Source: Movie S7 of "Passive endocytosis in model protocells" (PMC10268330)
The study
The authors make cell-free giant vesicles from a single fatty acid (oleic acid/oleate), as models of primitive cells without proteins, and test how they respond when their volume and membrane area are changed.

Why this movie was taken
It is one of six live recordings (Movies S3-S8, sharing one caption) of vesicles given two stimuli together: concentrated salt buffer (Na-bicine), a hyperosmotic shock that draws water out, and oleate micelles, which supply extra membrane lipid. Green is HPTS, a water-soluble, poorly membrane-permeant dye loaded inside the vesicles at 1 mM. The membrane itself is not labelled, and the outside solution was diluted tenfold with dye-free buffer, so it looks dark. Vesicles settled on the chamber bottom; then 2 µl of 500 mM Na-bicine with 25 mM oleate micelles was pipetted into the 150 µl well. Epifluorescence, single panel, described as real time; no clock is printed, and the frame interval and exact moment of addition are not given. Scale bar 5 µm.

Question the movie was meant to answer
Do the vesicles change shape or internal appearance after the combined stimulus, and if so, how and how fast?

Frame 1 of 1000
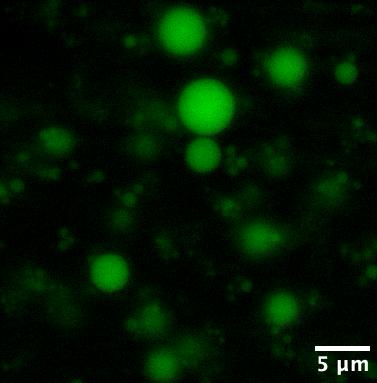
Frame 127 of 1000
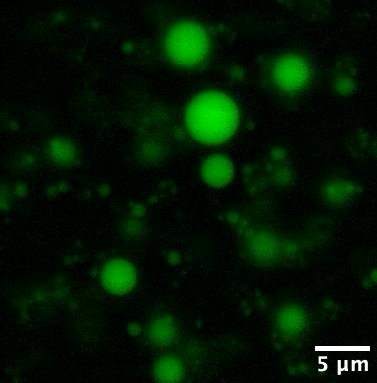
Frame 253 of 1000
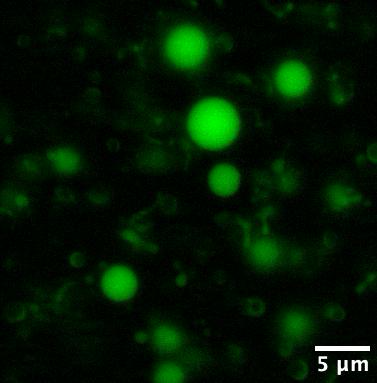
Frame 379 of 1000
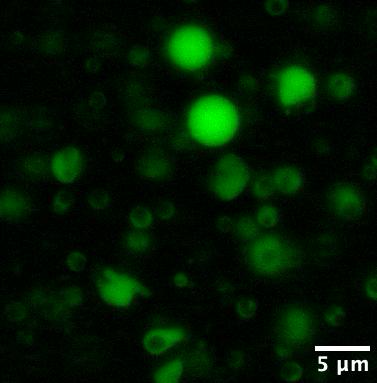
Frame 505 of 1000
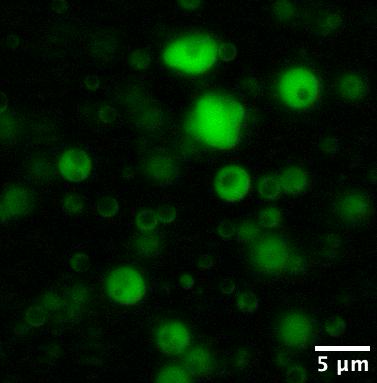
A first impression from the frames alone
A large vesicle loses about a quarter of its volume yet stays spherical, so some membrane area is unaccounted for. The notes measure about 10% narrowing of the largest vesicle by frame 430 with dye conserved, while its outline stays smooth and round. A smooth sphere 10% narrower has about 19% less area, and micelles should have added more. Established mechanics says surplus area should show as shape change, yet none is visible until about 475. Inference: oleate may be leaving the bilayer during this phase, possibly because the outside was diluted tenfold and single-chain lipid exchanges readily, or the area sits in tubes too thin to hold visible dye. If lipid is first lost and later gained, the system switches from net area loss to net area gain during the movie. Shrinkage is already under way early, so it may partly precede or be independent of the micelles.

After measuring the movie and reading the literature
Vesicles shrink while round before they buckle
In one movie, four of five measured soap-like vesicles narrowed by about 6-10% while staying round and keeping their dye before they buckled inward, so some membrane was out of sight or lost during that time, but the movie cannot say which.

What cannot be tested comes first. The membrane is not labelled, depth was not imaged, and there is no salt-only, micelle-only or unstimulated movie. Where the membrane area goes is therefore open.

What is seen is narrowing before buckling. In the main movie 4 of 5 tracked vesicles narrow by 6-10% while their outline stays round, then change shape. The fifth changes focus. The largest is the best case: radius down 9-10%, out-of-round 1-2%, dye index 0.99, centre brightness up 21-23%. Focus and zoom do not explain it. If it is a sphere it lost about 26% of its volume and 18% of its visible area. The other three have looser dye indices (0.94-1.13), so their volume loss is less secure.

Other movies support a weaker version. In S8, 3 of 6 vesicles narrow 2-4% with dye within 2.3% and then buckle; the three largest hardly narrow, and brighten in a way shrinkage does not explain. In S6, 9 of 9 narrow 1-6% and none buckles. S3 cannot be separated from focus, and S4 starts too late. Narrowing is thus neither of fixed size nor always followed by buckling.

Osmotic water loss is the likely cause of the volume change (inference). For the area, I prefer hidden storage below resolution, at about 45%. Charged phospholipid vesicles store area in inward tubes under 200 nm when deflated (PMC6081385), and the source authors call on negative spontaneous curvature and salt softening. My halo test around the largest vesicle could not detect or exclude outward tubes. Different buckling thresholds between movies speak against a fixed reservoir.

The first reader's inference, that oleate leaves the bilayer and later returns, is not shown. Small neighbours seem to have surplus membrane at frames 200-286, and dilution preceded filming by at least ten minutes. These arguments are indirect. Salt-reduced area per lipid and upright elongation are also open.

The source paper gives the general logic and says vesicles in S1 keep their shape for about 1 s. I found no size trace or area budget in its text, the full SI text, or Figs 1, 2 and 5. What remains new is modest: a measured round narrowing phase in pure oleate vesicles, mainly in one movie. Membrane-labelled confocal stacks and single-stimulus controls would decide the mechanism.

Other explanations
1. Net oleate loss (first reader), about 15%. For: single-chain lipid exchanges readily (PMC4097352). Against, indirectly: small neighbours become threads and rings at frames 200-286 (supplied frames), implying surplus membrane there at the same time; dilution happened at least 10 min earlier, so should have settled (inference); lipid loss alone does not expel water from a dye-tight vesicle. Not excluded.
2. Smaller area per lipid in salt, plus elastic relaxation, about 15%. The authors suggest salt bridging may reduce area. Untested.
3. Elongation along the optical axis, about 15% as main cause. Would look the same in widefield; an upright aspect of about 1.3 would conserve area with little volume loss (my calculation). Against: A, B, D and E would all have to stand upright; 2-fold in-plane distortion of A is 0.004-0.015. No depth data.
4. Focus or display, about 10% overall: unlikely for A, not excluded for parts of B and E (dye index 0.94-1.13), likely for C and S3, and something of this kind affects the largest S8 vesicles.

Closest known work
Nearest, opened at passages: PMC6081385. Charged DOPC/DOPG vesicles deflated by evaporation show tubes under 200 nm pointing inward, which store the excess as apparent area falls. Left as new here: a similar-looking round narrowing in pure oleate vesicles given salt and micelles together, in 4 of 5 vesicles of one movie, without evidence of tubes.
PMC10859933, opened at passages: hypertonic POPC vesicles turn flaccid, then form micrometre inward buds; there the deformation is immediate and visible.
PMC4097352, opened at passages: lipid competition model; oleate vesicles that are relaxed lose lipid to swollen ones; no single-vesicle shape data.
PMC8564416 and PMC11187966, not opened (abstract openings): area stored in nanotubes.

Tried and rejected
Focus or zoom as the cause in A: rejected. Outward-tube halo test: inconclusive, replacing my earlier wording. Fixed-fraction reservoir: not supported across movies. Size law for shrinkage rate: none. First D track jumped to A, redone. C discarded. S3 discarded. Corrections to my first version: automatic tracking in a check puts E's onset at 347, not 343; S6 does show dye-conserved narrowing in 7 of 9; S8 narrowing is 2-4% just before buckling.

